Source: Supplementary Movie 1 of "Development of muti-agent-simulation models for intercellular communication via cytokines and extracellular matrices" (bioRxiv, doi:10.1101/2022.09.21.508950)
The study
The authors build a two-dimensional computer simulation of cells, cytokines and extracellular matrix to ask how neutrophils sense the direction of cytokine signals, and compare it with live imaging of injured mouse tissue.

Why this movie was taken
It is the in vivo part of the study. Irradiated Acta2-DsRed mice received bone marrow from CAG-EGFP mice and were imaged one month later. The day before imaging, the epididymal fat was injured by mincing it and cauterizing its feeding artery. The fat was exposed outside the body of the isoflurane-anesthetised mouse. Green (GFP) marks cells derived from the donor bone marrow; the authors call them neutrophils, but GFP is not specific to neutrophils. Red (DsRed, Acta2 promoter) marks smooth muscle cells surrounding an arteriole. Single panel, wide-field fluorescence, 20x dry objective, one image every 30 s; the printed clock runs from 0:00:00 to 0:50:00 (50 min). No scale bar is visible.

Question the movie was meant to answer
How, if at all, do bone marrow-derived cells move and distribute in the injured fat over time?

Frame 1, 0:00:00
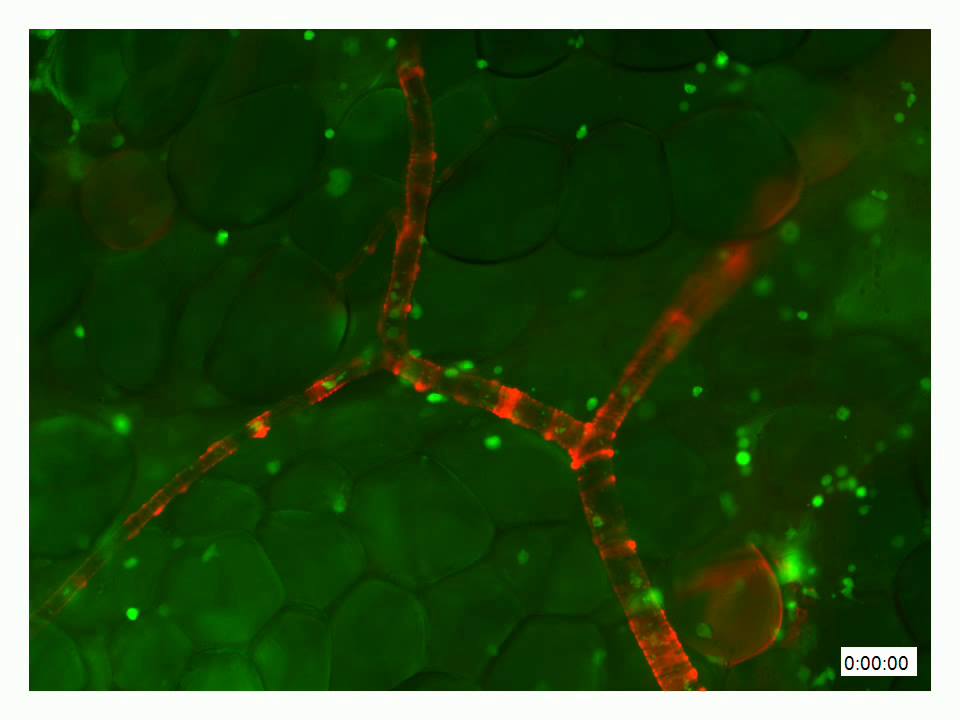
This is epididymal fat one day after mincing and cauterisation of its feeding artery. Large, lipid-filled adipocytes show as rounded, dim bodies packed around a branching arteriole. DsRed reports Acta2-expressing smooth muscle, whose cells wrap the vessel in circumferential bands and normally set its diameter and so the blood flow into the fat. GFP marks donor marrow-derived cells, probably many neutrophils at this stage, but monocytes and macrophages would carry it too.

In other injured tissues, dying cells and resident macrophages release chemoattractants. Neutrophils leave the blood mainly through postcapillary venules, then crawl through the interstitium and may cluster around damage. The movie tests whether such cells here migrate with a direction, wander or stay put.

Recruitment has evidently already happened: small, mostly rounded GFP cells are scattered among the adipocytes and along the arteriole. They are unevenly spread, with short strings and groups near the lower arteriole branch and an intense patch beside one adipocyte with a DsRed-bright rim. That patch could be a cell cluster, a large phagocyte or debris, since wide-field blur merges different depths. For the same reason, cells overlying the arteriole may be inside, on or beneath it. One frame cannot reveal movement or direction.

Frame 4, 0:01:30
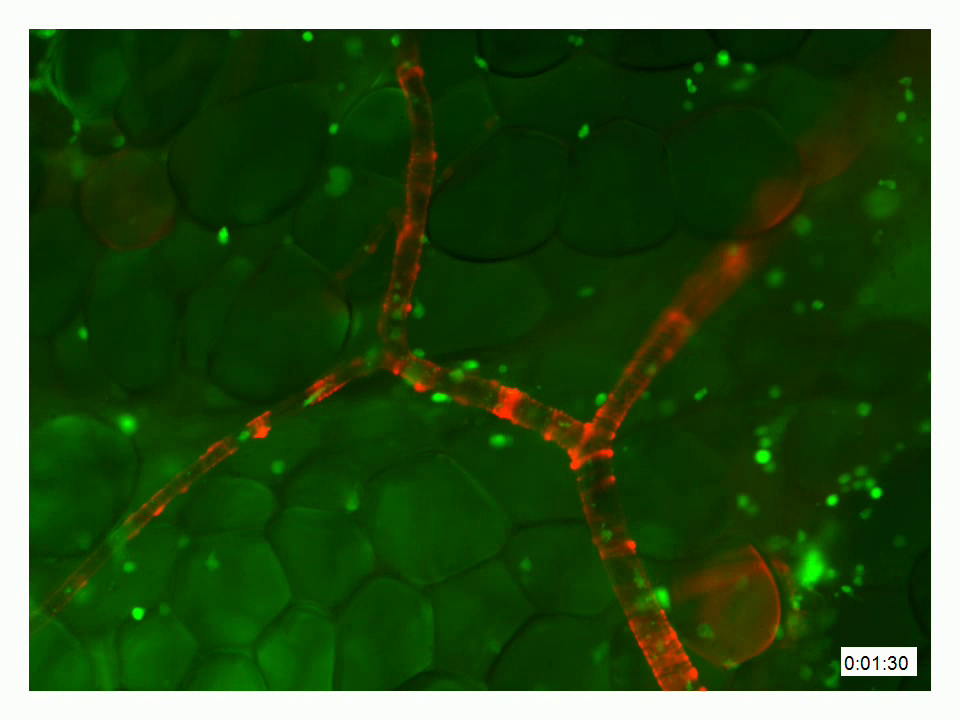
The largest displacements here are not migration. At 1:00 the DsRed-labelled right arteriole branch and the DsRed-rimmed adipocyte lurch by nearly a cell width, and by 1:30 they are back. At 1:30 the GFP features beyond the right branch, including the short strings, the intense patch and dim adipocyte outlines, jump away from the vessel by about one and a half cell widths, keeping their spacing. Leukocytes crawling independently would not step in unison. Because the largest jump of each label falls in a different frame, the two signals were probably recorded one after the other, and breathing displaced single exposures. Exposed abdominal tissue is rhythmically displaced by breathing (PMC10164931). Apparent sliding between GFP cells and vessel is therefore weak evidence for separate tissue layers.

Against that motion, a few cells may be active: one beside the right branch changes from rounded to elongated, and the small group beyond the patch rearranges slightly. Both would fit cytoskeletal remodelling in crawling leukocytes, though tilt or refocusing could contribute. The patch looks more compact, but this does not demonstrate recruitment. The arteriole shows no clear change in diameter.

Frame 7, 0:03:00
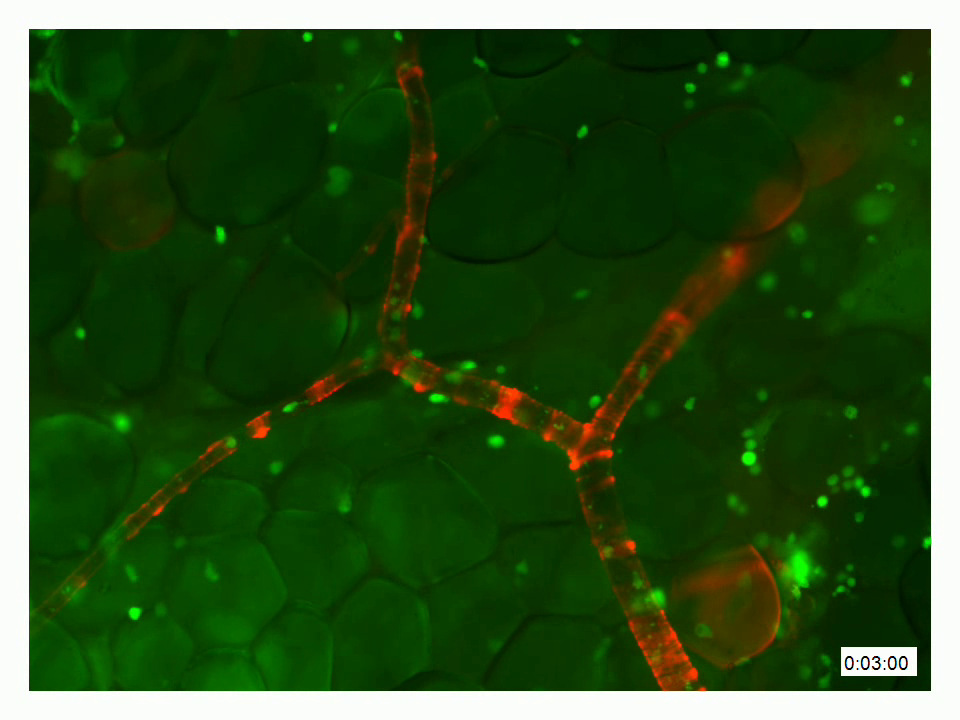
The GFP jump reverses: between 1:30 and 2:00 the strings, the intense patch and the dim adipocyte outlines come most of the way back together, while the DsRed-labelled vessel holds still. A displacement so brief, and confined to one signal, fits a breath caught in one exposure rather than chemotaxis.

Clear candidates for active migration lie along the arteriole. On its left branch, two GFP cells follow one another away from the junction, the leading one advancing about one cell length over the 90 s, past stationary DsRed bands and further than neighbouring cells drift. Another over the lower trunk shifts about a cell length after 2:00, away from the fork. Such slow steps suit crawling leukocytes rather than cells carried freely by blood; whether they are in the lumen, wall or surrounding tissue remains unresolved.

The cell that elongated beside the right branch is compact again, fitting cytoskeletal remodelling, though tilt could do the same. No shared heading toward the patch is evident.

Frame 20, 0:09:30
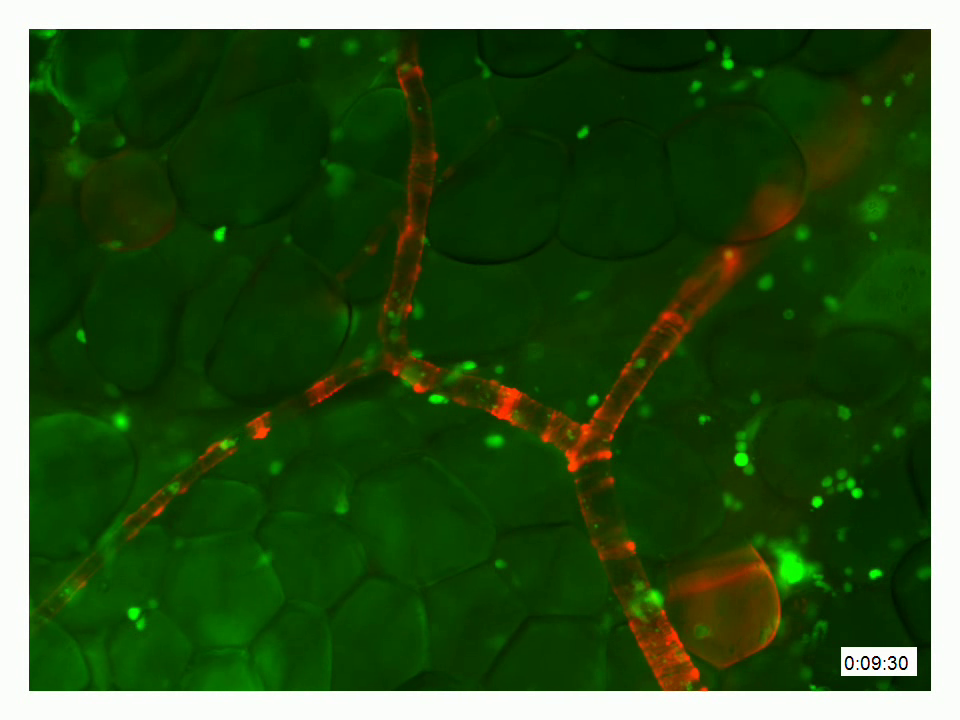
Active migration now stands out from tissue motion, because individual GFP cells travel steadily while their neighbours hold still. One enters at the far side of the injured area and advances about five cell lengths toward the intense patch in 6.5 min, on a fairly straight path. Nearer in, one elongated cell of the small group beside the patch stretches toward it and touches its edge by about 9:00, while two round neighbours stay put and are perhaps adherent or dying. From about 7:00 the patch also extends a pointed projection toward this cell. Contact from one side and approach from further out would fit leukocytes polarised by a local attractant, but two tracks do not prove chemotaxis.

The cell beside the right branch crawls about two cell lengths toward the string. Along the arteriole, GFP cells continue down the left branch past fixed DsRed bands. In the right branch, one cell moves toward the fork until about 6:00, then turns back, which argues for crawling rather than carriage by blood. The cell that left the fork reaches an existing bright group over the lower trunk. Movement is therefore mixed: some cells are directed, some reversing, many stationary.

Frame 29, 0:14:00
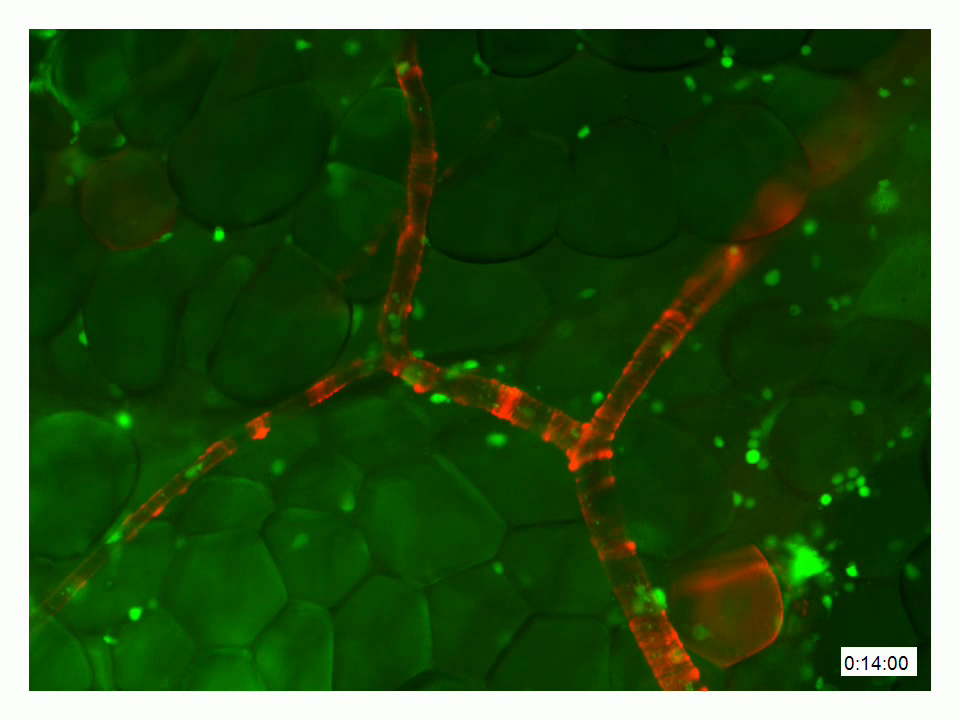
Leukocytes are converging on the intense GFP patch from several sides, so the case for clustering is stronger. The bright GFP cell tracked earlier closes about three cell lengths on it from the far side, changing shape as it goes and passing between two small round cells that stay in place. A second, elongated cell comes up from below, beyond the DsRed-rimmed adipocyte, by about two cell lengths, and a dimmer third starts inward from the string-facing side. All three gain on their neighbours, which requires active crawling.

By about 10:30 the elongated cell that had touched the patch is hard to separate from it, and by 12:00 that edge forms a clear triangular corner. Cells probably join or spread within a cluster around damaged tissue, although a single large phagocyte or refocusing remains possible. At 14:00 the GFP features, string and patch included, jump about one cell width away from the unmoved DsRed vessel, probably a breath caught in that exposure.

Elsewhere headings differ: a cell near the string moves roughly two cell lengths past its stationary neighbours, the right-branch cell continues away from the fork, and left-branch cells advance outward. Attraction, if present, appears local rather than field-wide.

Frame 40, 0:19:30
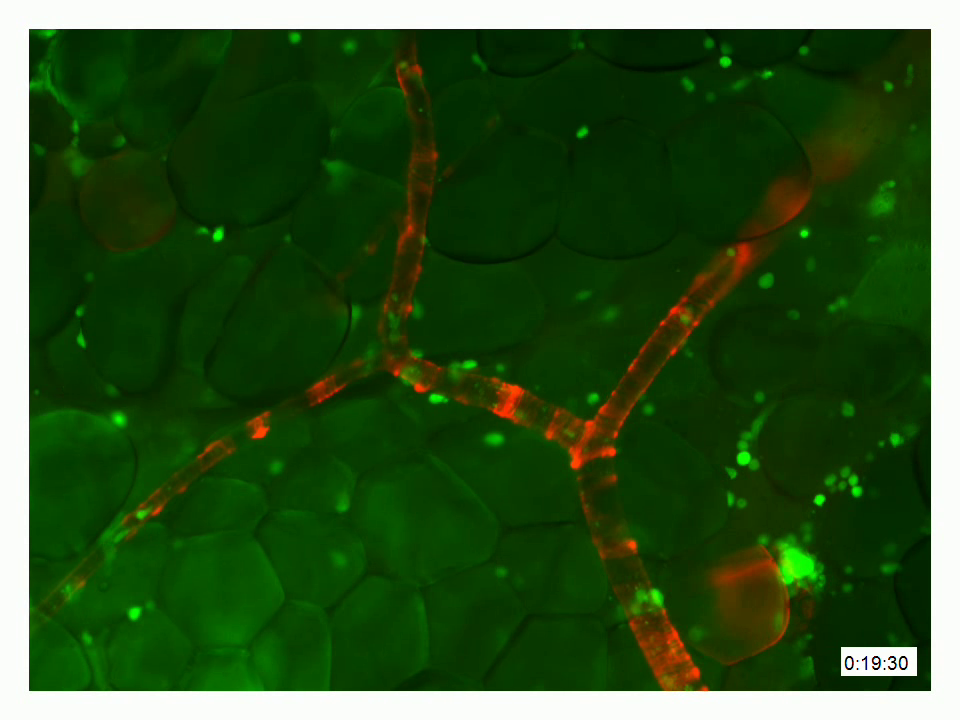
The clustering advances from approach to contact, with three leukocytes arriving within about three minutes. The bright GFP cell on the far side holds its distance until about 16:00, then stretches and crawls inward, reaching the patch's edge between 17:00 and 18:30. The elongated cell from below closes its remaining gap and merges with the lower edge by about 19:00, while the dimmer cell on the string-facing side draws out to a point and is no longer separate by about 18:00. Two small round cells beside the first crawler's path stay behind. By 19:30 rounded GFP bodies line the far edge, which favours a multicellular cluster over a single phagocyte. In other injuries, neutrophils clustering at a damage site release LTB4 that draws in more (PMC9038224); such a relay is possible here but untested.

At 19:30 the DsRed-rimmed adipocyte appears to abut the cluster, but only the DsRed structures shift in that frame while the GFP cells hold still, so the contact is probably apparent.

Elsewhere, the elongated cell beside the string crawls two to three cell lengths past it toward a stationary pair, and the right-branch cell moves farther from the fork, slowing after about 17:00. The round groups stay put, so recruitment remains local and selective.

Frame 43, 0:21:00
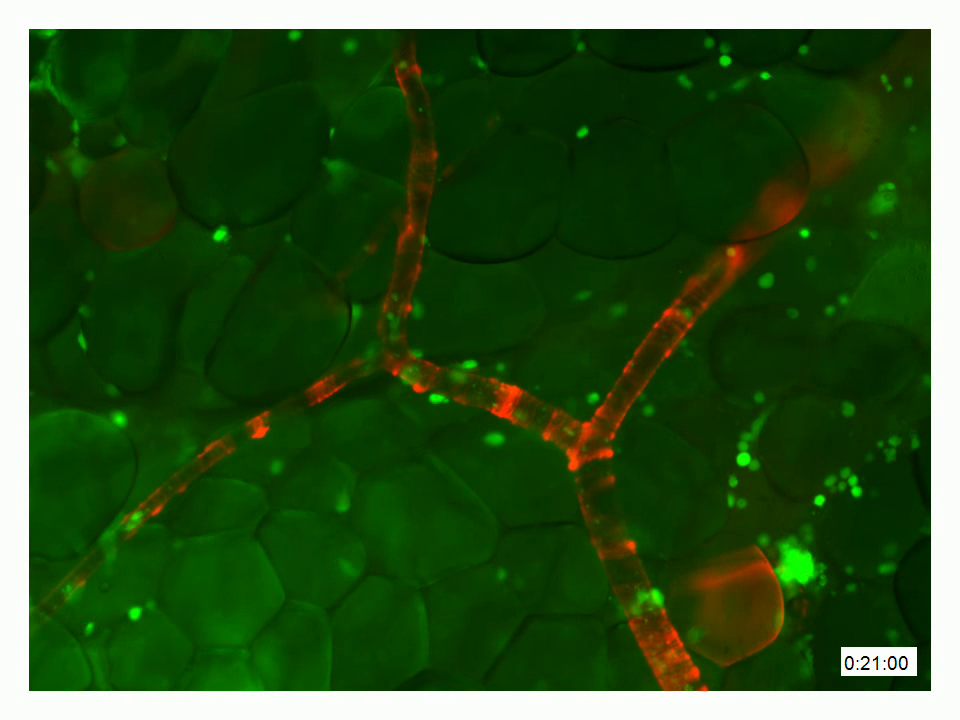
The GFP cells beyond the arteriole keep migrating locally, but the cluster gains no new cell from a distance. The clearest crawler is the cell beside the string: it advances nearly one cell length over 90 s toward the stationary pair, rounding up from a pointed shape while the string stays put. A leukocyte cycling between extension and retraction would move this way; whether the pair attracts it is unknown. Farther out, near the field edge, a close couple of GFP cells pulls apart, one staying while the other moves toward the round group.

The cluster looks broader and more lobed, mainly by 20:00, as the cells that reached its edge lose their separate outlines. Packed cells may be spreading or rearranging, although refocusing could contribute. By 20:00 the DsRed-rimmed adipocyte and right arteriole branch return to their earlier place while all GFP cells hold still, so the apparent contact was a one-frame displacement of the DsRed signal. For the same reason, the shift between the branch and the GFP cells over it is not evidence of crawling.

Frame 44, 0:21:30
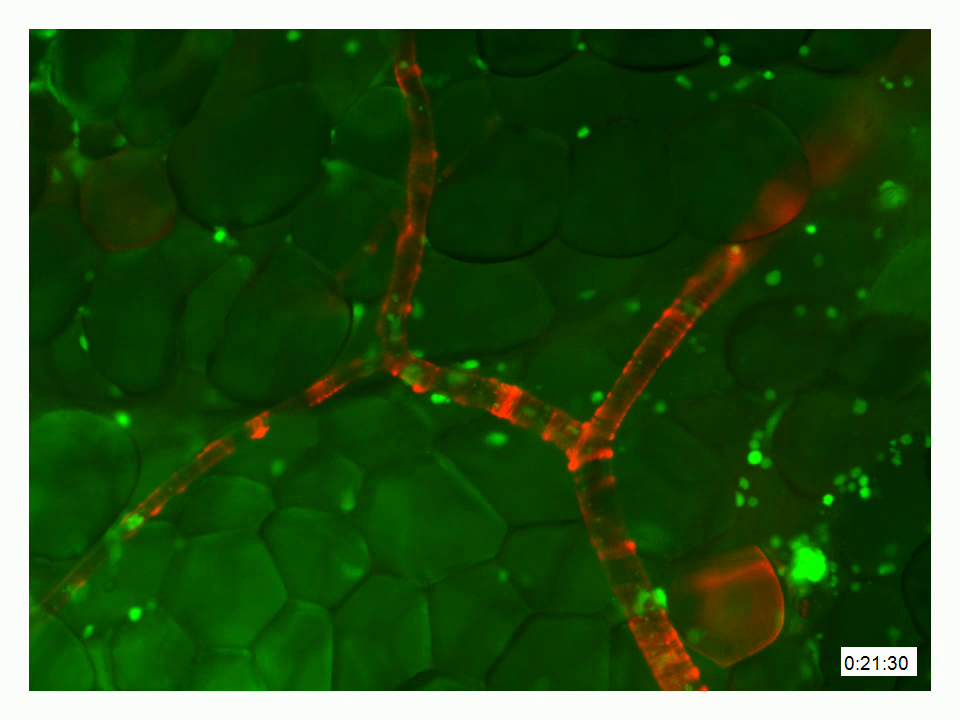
The GFP cells jump together away from the arteriole by about a cell width in 30 s, and this is not migration. Dim adipocyte outlines and cells over the right branch jump too, yet the DsRed-labelled vessel and adipocyte stay exactly in place. A breath displacing only the GFP exposure explains this more simply than one layer of fat sliding over another. The string and cluster shift more than GFP cells nearer the arteriole trunk, so the tissue deforms rather than moving as a rigid sheet.

The gap that opens between cluster and DsRed-rimmed adipocyte is therefore probably apparent. A small, faint GFP body shows at the adipocyte's edge, so part of the broad, lobed outline at 21:00 was probably overlap rather than growth.

Active movement shows only relative to this jump. The crawler near the stationary pair gains little ground and appears to pause, rounded. Farther out, the two GFP cells that pulled apart roughly double their separation: one keeps its place while the other, now elongated, heads inward toward the round group. Such divergence fits independent crawling.

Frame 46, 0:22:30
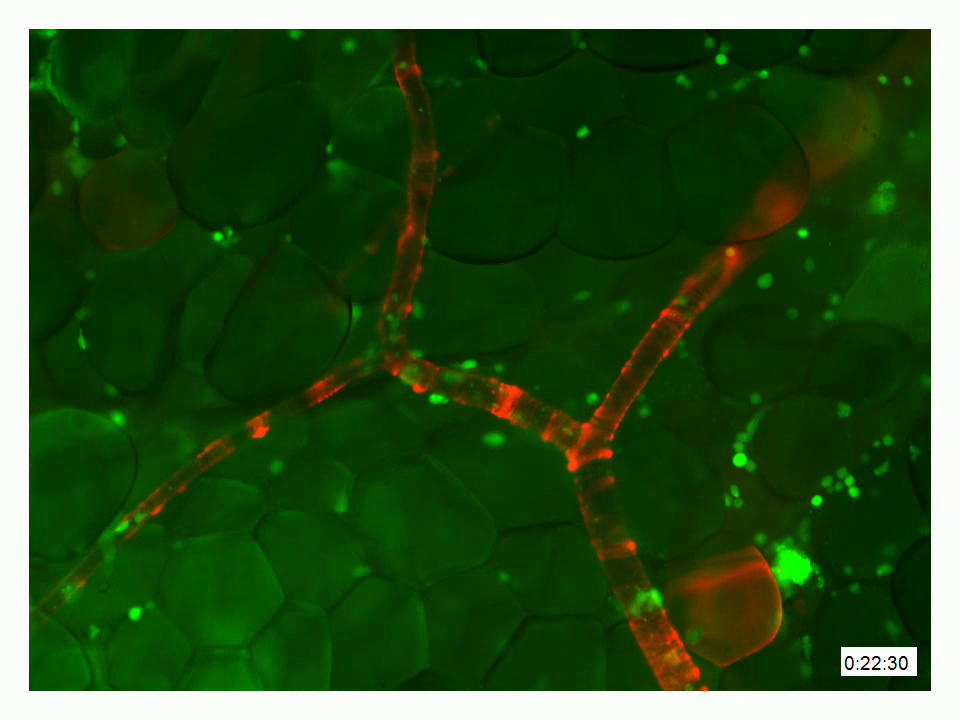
The GFP features return to their earlier place between 22:00 and 22:30, undoing the last jump, while the DsRed-labelled fork barely moves. Dim adipocyte outlines beyond the right branch and below the left branch go with the cells, as expected if the whole tissue had been displaced during the GFP exposures. The cluster again appears to touch the DsRed-rimmed adipocyte and overlaps the faint body at its edge, so any apparent broadening is not recruitment.

Beneath this, two leukocytes crawl. The one near the stationary pair, already gaining on it by 22:00, elongates and reaches the pair's edge by 22:30, fitting renewed protrusion after its pause. Farther out, the cell that left its partner near the field edge stretches and moves about a cell length toward the round group. Crawling thus appears intermittent and individual, and both cells head for stationary neighbours; whether those neighbours attract them is unknown.

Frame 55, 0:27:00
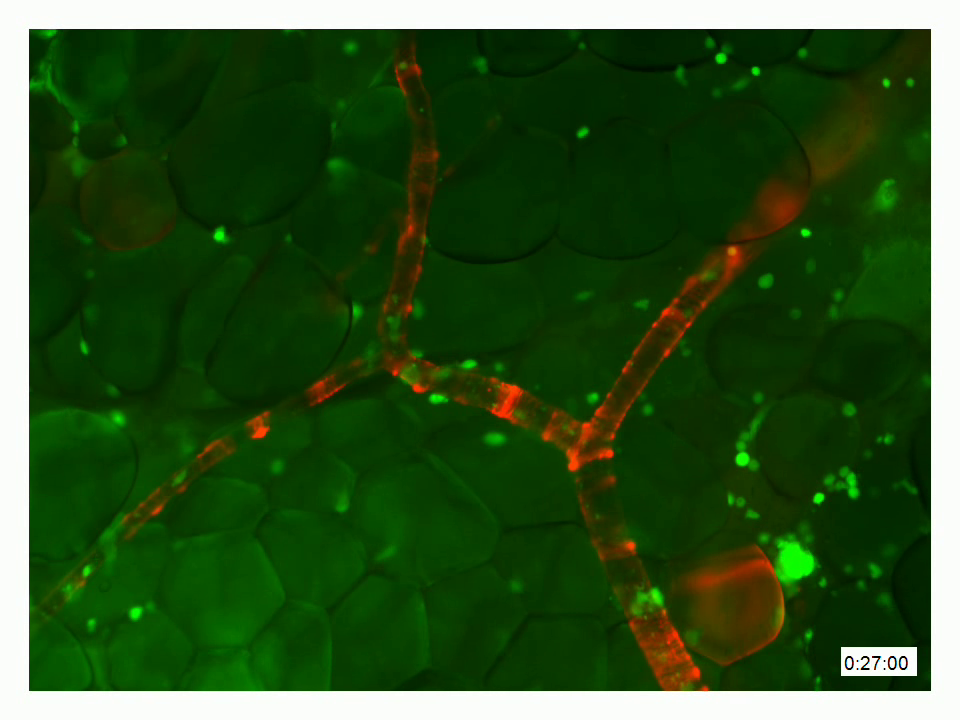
Two leukocytes now reach stationary neighbours, and neither stops there. The crawler merges with the pair by about 23:30; an elongated cell then protrudes from the pair's cluster-facing side by 24:30, separates by 26:00, and by 27:00 is clear of the two remaining cells by about one cell length. It probably passed through, although contact hides identity and a pair member could have left instead. Either way, the pair now looks like a waypoint rather than a destination.

A second GFP cell, the one that left its partner near the field edge, crawls about three cell lengths to the round group, touches it by 25:00 and pushes between its members by 27:00, while those members barely move. Nearby tissue shifts little, so both advances are active locomotion, and both headings fit, without proving, attraction toward the cluster.

The cluster becomes rounder, and one of two small cells at its far edge is no longer separate while the other remains outside. Joining is possible, but blur could hide it. The string stays put. In the right arteriole branch, a GFP cell appears farther from the fork, so headings still differ.

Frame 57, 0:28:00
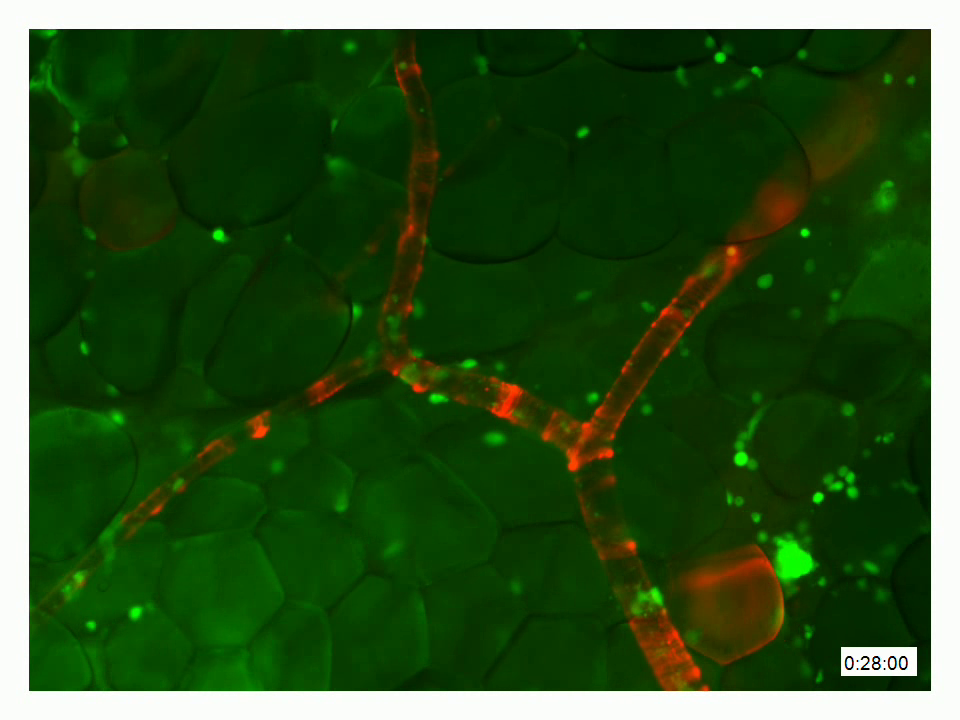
Two leukocytes keep crawling toward the cluster through or past stationary neighbours. The one that emerged from the stationary pair is still elongated at 27:30, then rounds up and gains most of its roughly two-thirds of a cell length by 28:00. The pair behind it does not follow, so tissue motion cannot account for the advance. The shape change fits a stretched cell body retracting its rear.

The other, which had entered the round group, threads between its members: it lies among them at 27:30 and by 28:00 is elongated on the group's cluster-facing side, while the round cells keep their places. A deformable, weakly adhesive leukocyte would squeeze past neighbours in this way. Two inward headings from different sides strengthen the case for local attraction, although neither cell has reached the cluster.

The cluster turns from rounded to angular, but no cell is seen joining it. At 27:30 the GFP features jump together away from the DsRed-labelled vessel and return by 28:00, again without any shift of the vessel itself.

